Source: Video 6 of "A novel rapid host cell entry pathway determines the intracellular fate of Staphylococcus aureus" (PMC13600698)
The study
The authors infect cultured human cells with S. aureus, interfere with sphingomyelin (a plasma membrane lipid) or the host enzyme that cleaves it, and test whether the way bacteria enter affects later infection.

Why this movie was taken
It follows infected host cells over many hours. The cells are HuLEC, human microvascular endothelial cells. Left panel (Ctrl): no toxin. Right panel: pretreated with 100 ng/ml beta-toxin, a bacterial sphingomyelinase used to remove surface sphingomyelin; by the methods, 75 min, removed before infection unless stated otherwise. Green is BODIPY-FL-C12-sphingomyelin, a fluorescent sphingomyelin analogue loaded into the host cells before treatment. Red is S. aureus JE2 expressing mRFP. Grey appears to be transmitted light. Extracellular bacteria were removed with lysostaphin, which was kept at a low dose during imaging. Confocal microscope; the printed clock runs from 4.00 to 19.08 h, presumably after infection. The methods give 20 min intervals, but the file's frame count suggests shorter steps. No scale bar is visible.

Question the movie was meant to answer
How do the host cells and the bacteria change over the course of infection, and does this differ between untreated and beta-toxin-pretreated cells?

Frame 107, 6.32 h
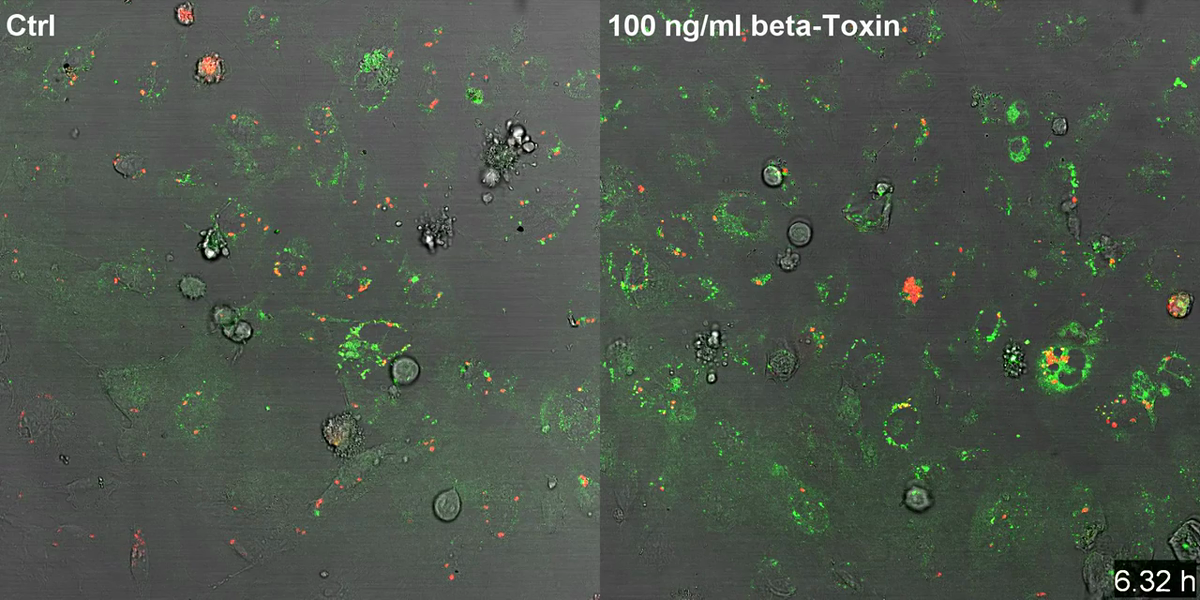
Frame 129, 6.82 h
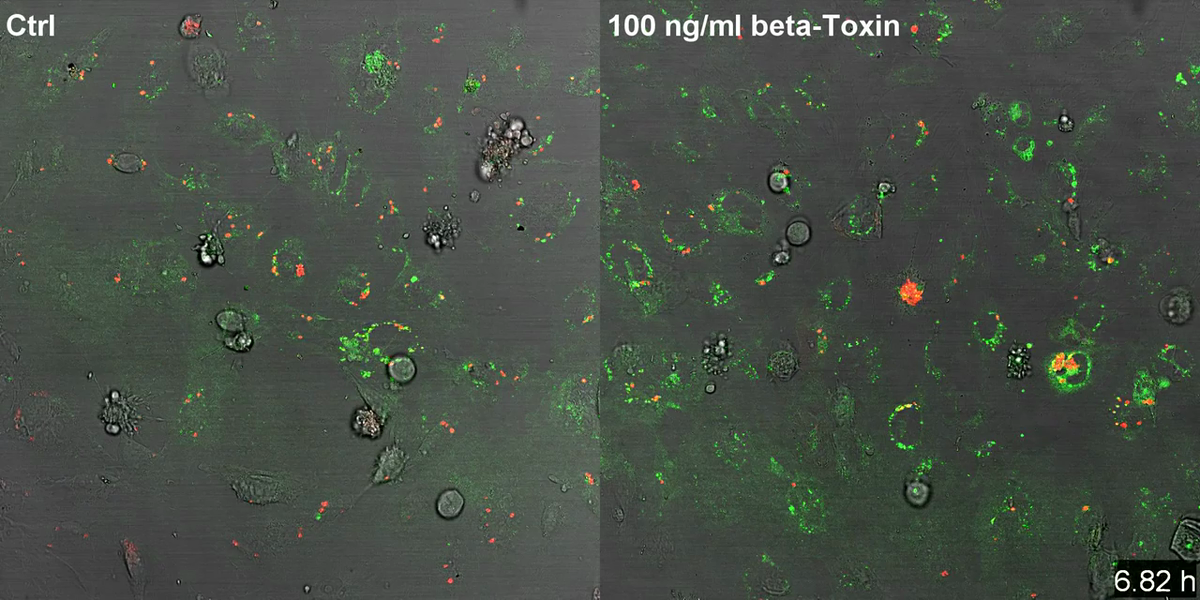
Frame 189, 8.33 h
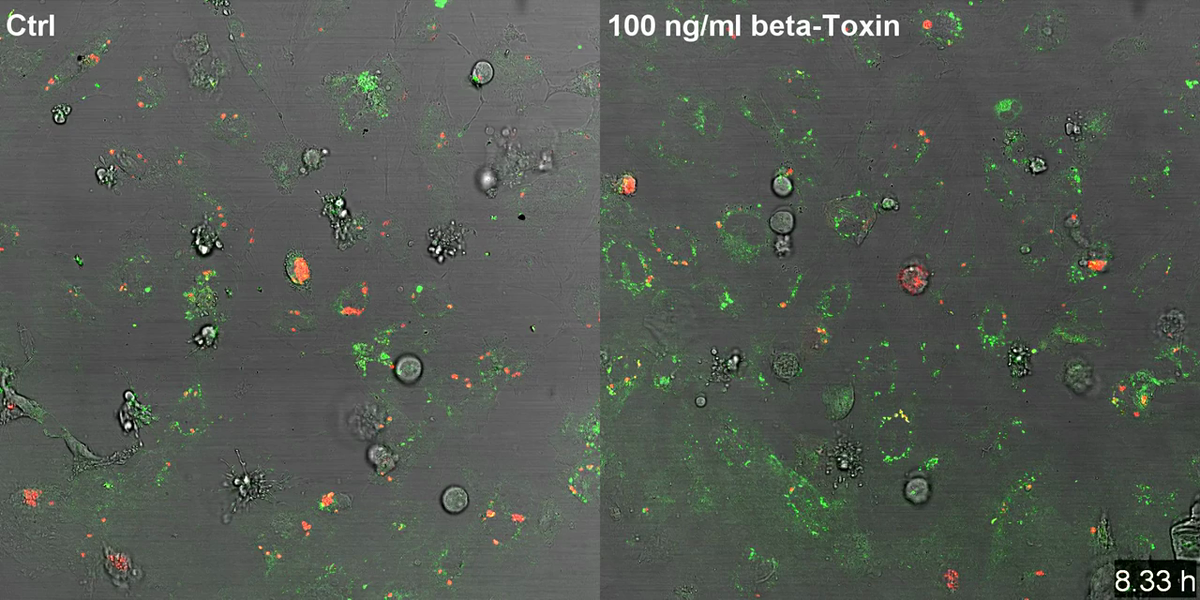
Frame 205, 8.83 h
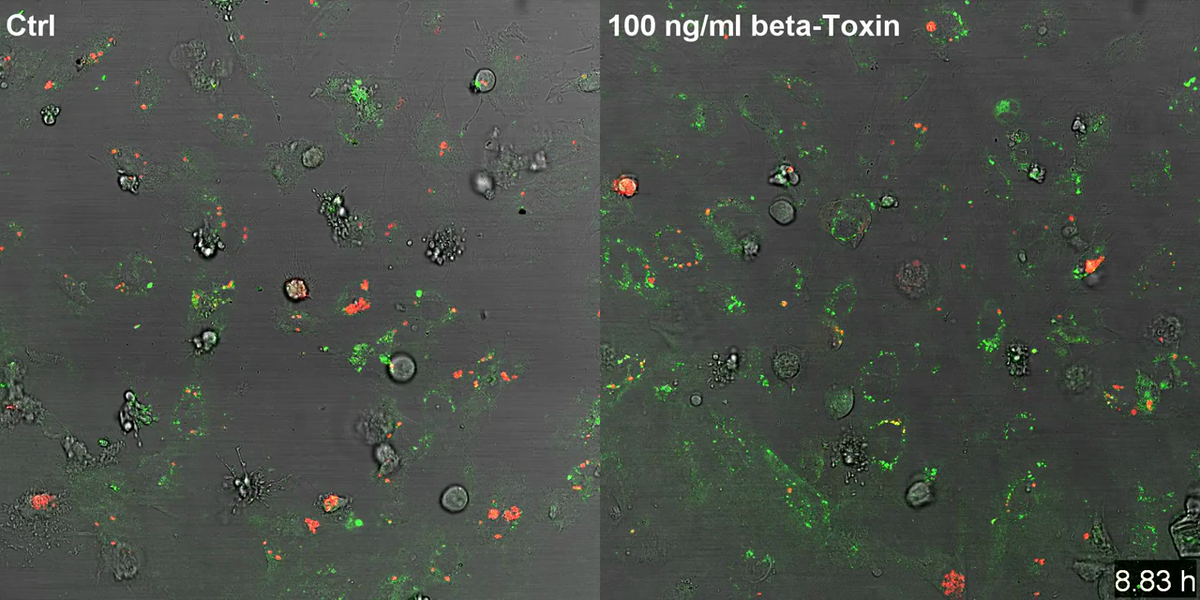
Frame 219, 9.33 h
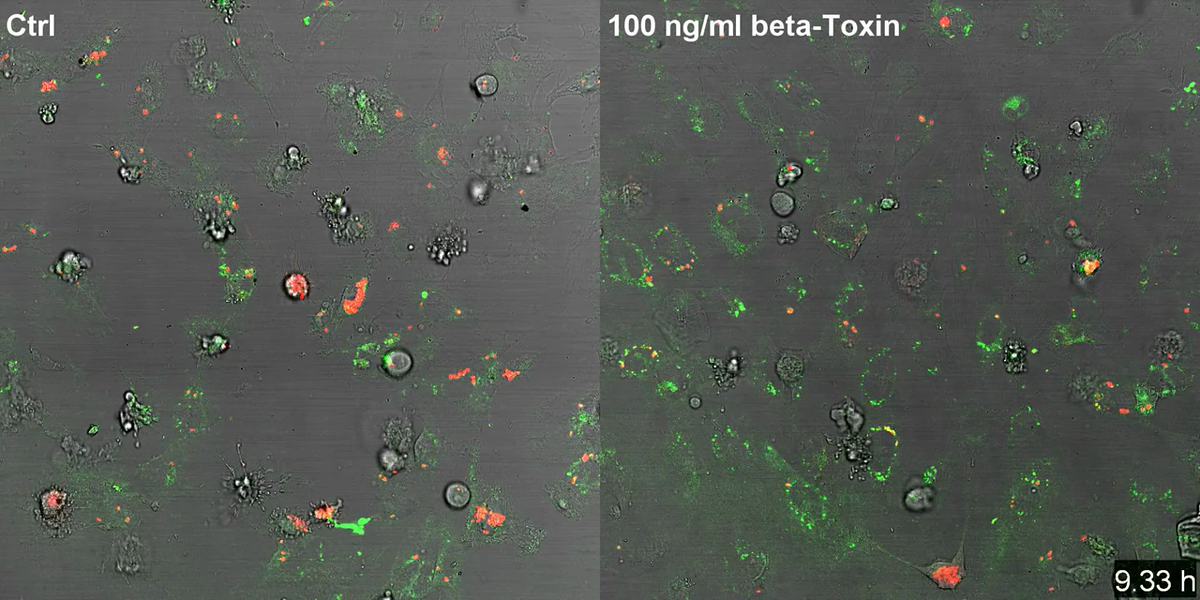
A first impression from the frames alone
One focus founds the lethal mass while other bacteria in the same host hardly change. Seen: at 6.32 h this host has several small mRFP spots around its nucleus, some overlapping the lipid probe on one side. A focus on the opposite side enlarges at 6.82, 7.15 and 7.49 h and dominates the cell by 7.82 h. The probe-overlapping spots stay small and in place until at least 7.49 h. All share one host and one medium, so host-wide state or dose cannot alone explain the difference. Inference: fate is set per bacterium or per compartment, so the lethal mass may descend from one or a few bacteria that escaped or woke up. The notes describe variation between hosts but not this variation within one host. No escape marker is present.

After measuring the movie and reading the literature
Bacteria sharing one cell grow very unequally
Inside one infected human cell, one small group of Staphylococcus doubled about every 26 to 30 minutes and came to fill the cell, while other bacteria beside the same nucleus barely increased for about an hour and a half; a similar split was seen in 4 of 15 other places chosen for inspection.

This movie has no escape, viability or two-colour marker and no z-stack, so cause and ancestry cannot be tested, and Figure 6C could not be opened. What can be tested is whether bacteria under one host outline grow unequally. They do.

In the index host the right-hand focus rises 20-fold in red signal between 5.49 and 8.08 h, at 2.29 doublings per hour (26 min) over 6.16-7.15 h. The left-hand foci, across the nucleus, total about 6,500 units at 6.0 h and 6,400 at 7.15 h, with a slope of 0.16 ± 0.08 doublings per hour to 7.32 h, or 0.29 ± 0.07 to 7.65 h. Lateral drift is below half a pixel in the window, and the modest rise in sharpness is far too small to explain this. After 7.5 h remnants merge into the mass; by about 8.6 h the host is rounded.

Growth explains this better than assembly: the left inventory neither falls nor could supply the gain. Supply from outside the optical plane remains open.

A similar split appears in 4 of 15 other windows chosen by eye, two in each panel: growing foci rose about five- to tenfold, most bystanders less than twofold. One bystander at (910,155) does not fit: it appeared and jumped more than threefold in one step. The other 11 windows give no clear repeat. These counts show the pattern exists in both panels, not how common it is.

Three results cut the first interpretation. Before 5.3 h the later founder was static while the other spots rose, so the difference is one of timing and not a fate visible from the start. 'One focus' does not mean one ancestor: two spots found this mass, and two growing foci fuse at (490,515). And lipid-probe overlap, telling in this host, predicts growth poorly over 187 tracks: one of four groups correlates, uncorrected.

Unequal growth in one host argues against host-wide state or medium as the sole control. Escape to the cytosol is a natural explanation, since the paper calls it a prerequisite for replication; yet the paper also reports more early escape without significant replication under ASM inhibitors, and others describe replication inside autophagosomes. Dead static foci or an overlapping neighbour remain possible.

The paper uses the movie only for host survival. Earlier endothelial time-lapse compares hosts; macrophage work treats the host as the niche; for Salmonella, fast and slow populations in one cell are established. What is left is a measured S. aureus case in 5 hosts. A two-colour infection with an escape reporter and z-stacks would decide.

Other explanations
1. Gathering of bacteria already in the host (about 10% as main cause): against, constant left inventory and near-exponential rise; for, two spots join early and remnants merge late. Out-of-plane supply is untested without z-stacks; the fastest fit, 23 min per doubling, is quick enough that brightening or focus may add a little.
2. Focus or z drift (about 5%): lateral drift is small and the index rise is far beyond the panel trends, but z was not measured. At (37,500) a mass appears abruptly at frame 181 (0 to 8,520), so focus can fake a mass; not counted.
3. Static foci dead, damaged, or in an overlapping neighbour (about 10%): they keep red and, by eye, move with the nucleus; viability untested. Could accompany the best explanation.
4. Probe overlap marks the non-growing compartment: fits the index host, came out against as a general rule. Early green/red against growth over 187 tracks: rho -0.01 (control early, N=79, p=0.96), -0.40 (control late, N=35, p=0.018, uncorrected for four tests), -0.23 (toxin early, N=49, p=0.11), -0.10 (toxin late, N=24, p=0.64); a check. Some probe-rich foci grew. Tracks break when masses merge.

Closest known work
Nearest opened on the same pathogen and cell kind: PMC5515828 (passages): USA300 in endothelial EA.hy926 cells, images every 20 min; growth and lysis, non-replicating persistence, or control. Same: unequal growth in endothelium. Differs: compared between hosts.
Nearest opened on principle: PMC5632677 (passages, review): Salmonella fast cytosolic and slow vacuolar populations co-exist in one host cell, followed live. Differs: species.
Left as new: timed, measured unequal growth of S. aureus foci inside single endothelial hosts, in 5 hosts.
Also opened by passages: PMC13600698 (source; population averages); PMC9867732 (macrophages, finite permissive niches, most with one bacterium; host as unit); PMC6299164 (growth-dilution dye in macrophages, static images in the passages read); PMC9684519 (escape tracks with replication across isolates); PMC7198484 (non-dividing S. aureus under antibiotic); PMC8443034 (escape, cytosolic replication, death in HeLa); PMC8013776 (replication inside autophagosomes before escape, so growth does not prove a cytosolic place).
Abstracts only: PMC3374820, PMC9765609. PMC3969633 could not be opened.

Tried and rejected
Probe overlap as a general predictor: not supported in 3 of 4 groups. Lateral drift or panel-wide focus as the cause in the index host: rejected for size. Visible left foci moving into the mass before 7.5 h: rejected by inventory. Strict single-founder rule: rejected. Fixed fate from 4 h: not supported, since the founder was static until about 5.5 h. (37,500) as a repeat: rejected for focus. Video 5: masses too small to assign to hosts. Video 4: one focus gains CWT by 4.3 h while others stay negative, but probably in different cells.

